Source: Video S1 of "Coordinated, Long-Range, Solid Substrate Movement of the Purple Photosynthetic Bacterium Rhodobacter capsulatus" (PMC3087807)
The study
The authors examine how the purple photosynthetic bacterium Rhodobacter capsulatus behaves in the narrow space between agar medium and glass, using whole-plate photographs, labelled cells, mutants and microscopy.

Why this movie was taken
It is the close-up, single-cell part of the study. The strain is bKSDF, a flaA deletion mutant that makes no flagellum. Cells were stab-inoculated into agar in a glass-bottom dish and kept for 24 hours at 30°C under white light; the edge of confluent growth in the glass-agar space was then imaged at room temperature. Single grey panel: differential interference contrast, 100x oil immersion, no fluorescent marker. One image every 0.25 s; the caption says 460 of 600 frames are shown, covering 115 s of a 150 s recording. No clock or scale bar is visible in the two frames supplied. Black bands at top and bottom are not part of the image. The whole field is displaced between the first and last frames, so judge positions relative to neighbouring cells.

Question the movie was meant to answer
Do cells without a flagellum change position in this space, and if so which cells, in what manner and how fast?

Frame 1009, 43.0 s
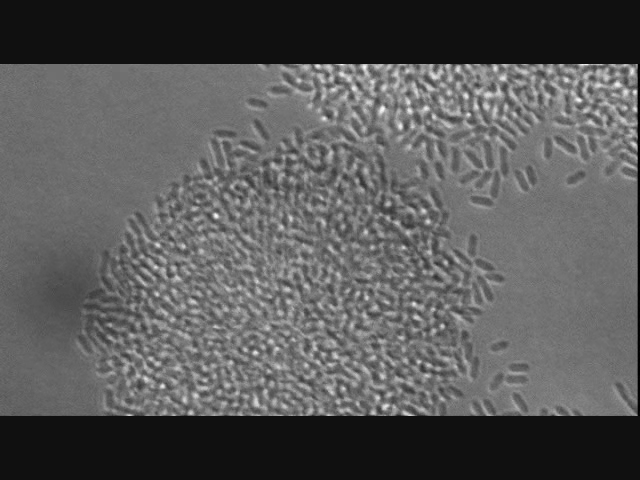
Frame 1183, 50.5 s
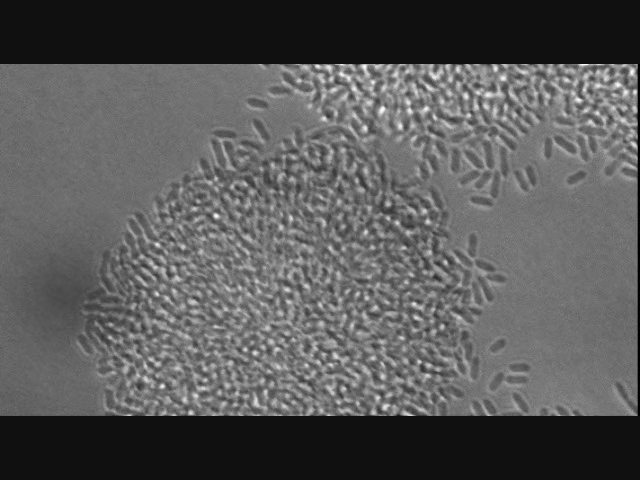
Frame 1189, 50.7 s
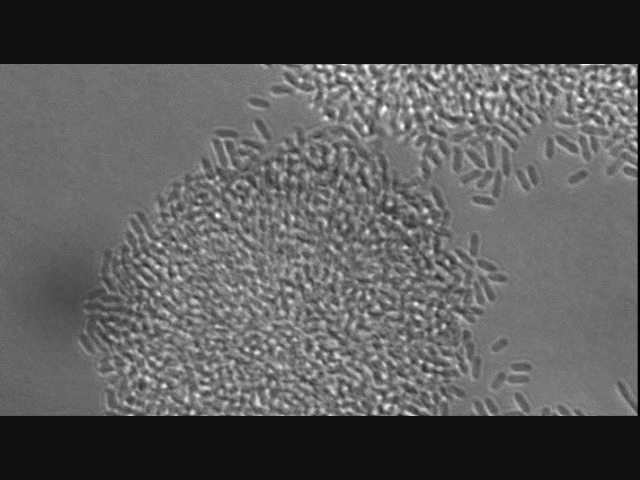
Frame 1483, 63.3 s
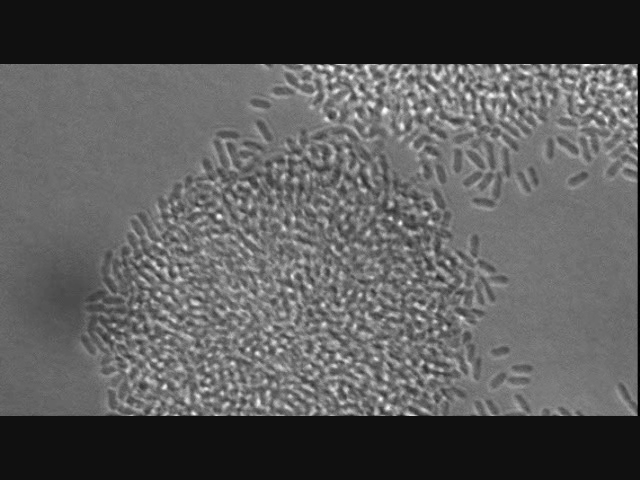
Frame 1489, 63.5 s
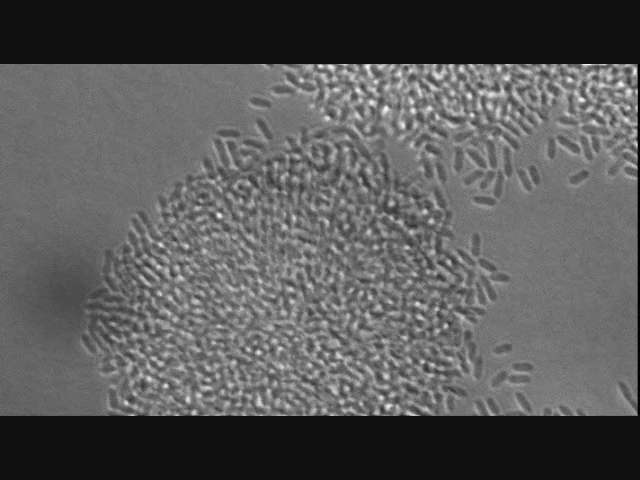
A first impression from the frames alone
Two neighbouring rods appear to exchange places by sliding in opposite directions. Seen: between about 46 and 52.5 s one rod creeps toward the smaller mass and leaves clear space. Its neighbour turns upright, then slides the other way by about a body length into that space and stays to 63.3 s. Rods just beyond hold still, and most of the return slide is unbroken by a field jump. Inference: flow, growth or a shared push would not readily give opposite moves of touching cells within seconds. Opposed pulls, a cell levering along its neighbour, or release of stored crowding stress remain possible. Two cells keeping their identities through close contact is probable, not certain.

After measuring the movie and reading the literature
One cell squeezes in, its neighbour backs out
At the edge of a crowd of bacteria without flagella, one rod nudged up beside its neighbour over about seven seconds and stopped, and about three seconds later the neighbour turned and slid back about one body length into the spot the first rod had left; this was seen once.

What drives the second cell cannot be tested here: there is one movie, one event, and no killed or mutant control. What follows is one pair of cells.

The paper asks whether Rhodobacter capsulatus cells without a flagellum move between agar and glass. At the junction of two cell masses, the first reader saw two neighbouring rods seem to trade places.

The event is real. After registering the field I fitted the rods every 0.21 s. Rod A crept about one body length from 46.3 to about 53.5 s, lying down against rod B and tilting it by some 30°, then stopped. B sprang back, stood upright at about 56 s, and moved about one body length in 1.9 s into the place A had left. Of 45 rod positions fitted in the clear fringe, only these two moved more than half a body length; the census missed some rods. During B's slide A and both control rods moved no more than 1 px, so flow, drift, growth or a shared push do not explain it.

The description needs narrowing. The moves are consecutive: A had been still for about 3 s, and B moved away from it. The swap is half a swap: B lands within 4 px of A's old place, but A ends 13 px from B's. B's travel was not steady: it went fast, nearly stopped at 57.6-58.2 s, and finished across a field jump at 58.46 s. A's main turn touches another jump at 50.78 s. Image change across these two jumps is small, and both rods are visible throughout, so a mix-up of the pair is unlikely. Earlier, B seems to have sat in the lower slot and A to have arrived from well below, but those histories cross larger jumps and are inferred.

The simplest account is the stop-and-go, long-axis movement with occasional reversals that the authors report for this movie, played out in a corner with few free places. B's path followed its own axis, as they describe. Passive release of crowding stress remains a serious rival, since B had just been tilted and moved fast, then slow. The paper reports, without data, that pilus knockouts still move.

Reversal on collision is known in twitching Pseudomonas at an agarose-glass interface. What is left as new is one described instance of a pressed neighbour backing into a vacated place. One event cannot show that contact caused it. I rate it a genuine but small instance of known behaviour.

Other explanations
1. Release of crowding stress, with B passively expelled (about 22%). For: B was tilted by A; fast-then-slow travel. Against: about 1.5 s of rest after springing back; a full body length of travel over clear ground. Not excluded.
2. Pulling or levering of B by A, or opposed pulls (about 8%). For: contact at 50-54 s. Against: A did not move during the slide and B moved away from it. A tether to another cell is not excluded.
3. Fluid flow, drift or growth (about 2%). Against: A, C and D ≤1 px during the slide; only 2 of 45 fitted positions moved far.
4. Identity or encoding artefact (about 3%). For: jumps at 50.78 and 58.46 s touch both moves. Image change across most of the nine grid jumps tested exceeds the 1.3 s change within a block, so they may hide time or be encoder refreshes. Against: the jump at 58.46 s shows less change (1.12) than 1.3 s within a block (1.69), and that at 50.78 s only slightly more (1.92 against 1.56); most of each move lies between jumps.

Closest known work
Nearest: PMC3087807 (source, opened): same strain and movie, intermittent long-axis movement and reversals. Left as new: one described instance of a cell wedging in, tilting its neighbour, and the neighbour then backing into the vacated place.
PMC10519157 (opened, passages): P. aeruginosa twitching at an agarose-glass interface; cells reverse spontaneously or on collision. Same: reversal and contact in a similar gap. Differs: known pilus system and counted collisions; here one event, and the pressed-on cell is the one that goes back.
PMC8513845 (opened, passages): Tad-pilus twitching in Liberibacter crescens, an alphaproteobacterium; a possible type of engine, no pair behaviour in the passages read.
PMC4263163 (abstract only): pilus 'slingshot' in P. aeruginosa; a lead only.
PMC10803039 (abstract only): contact affects reversal frequency in M. xanthus; a lead only.

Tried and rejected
The upper-left rods show no exchange in this window; the pair is at the right-hand junction. Simultaneous opposite sliding was rejected by the tracks. My earlier claim that B slid at a steady pace was rejected by forward tracking. Field jumps mostly recur every 180 frames and are often followed by grain; I could not decide between encoder refresh and missing time. B's apparent 17 px move at 14.7-14.9 s across one jump favours hidden time there. The census did not cover the dense masses and missed some rods, so no event rate is given. Seven literature searches found no described pair exchange of this kind in titles and openings.

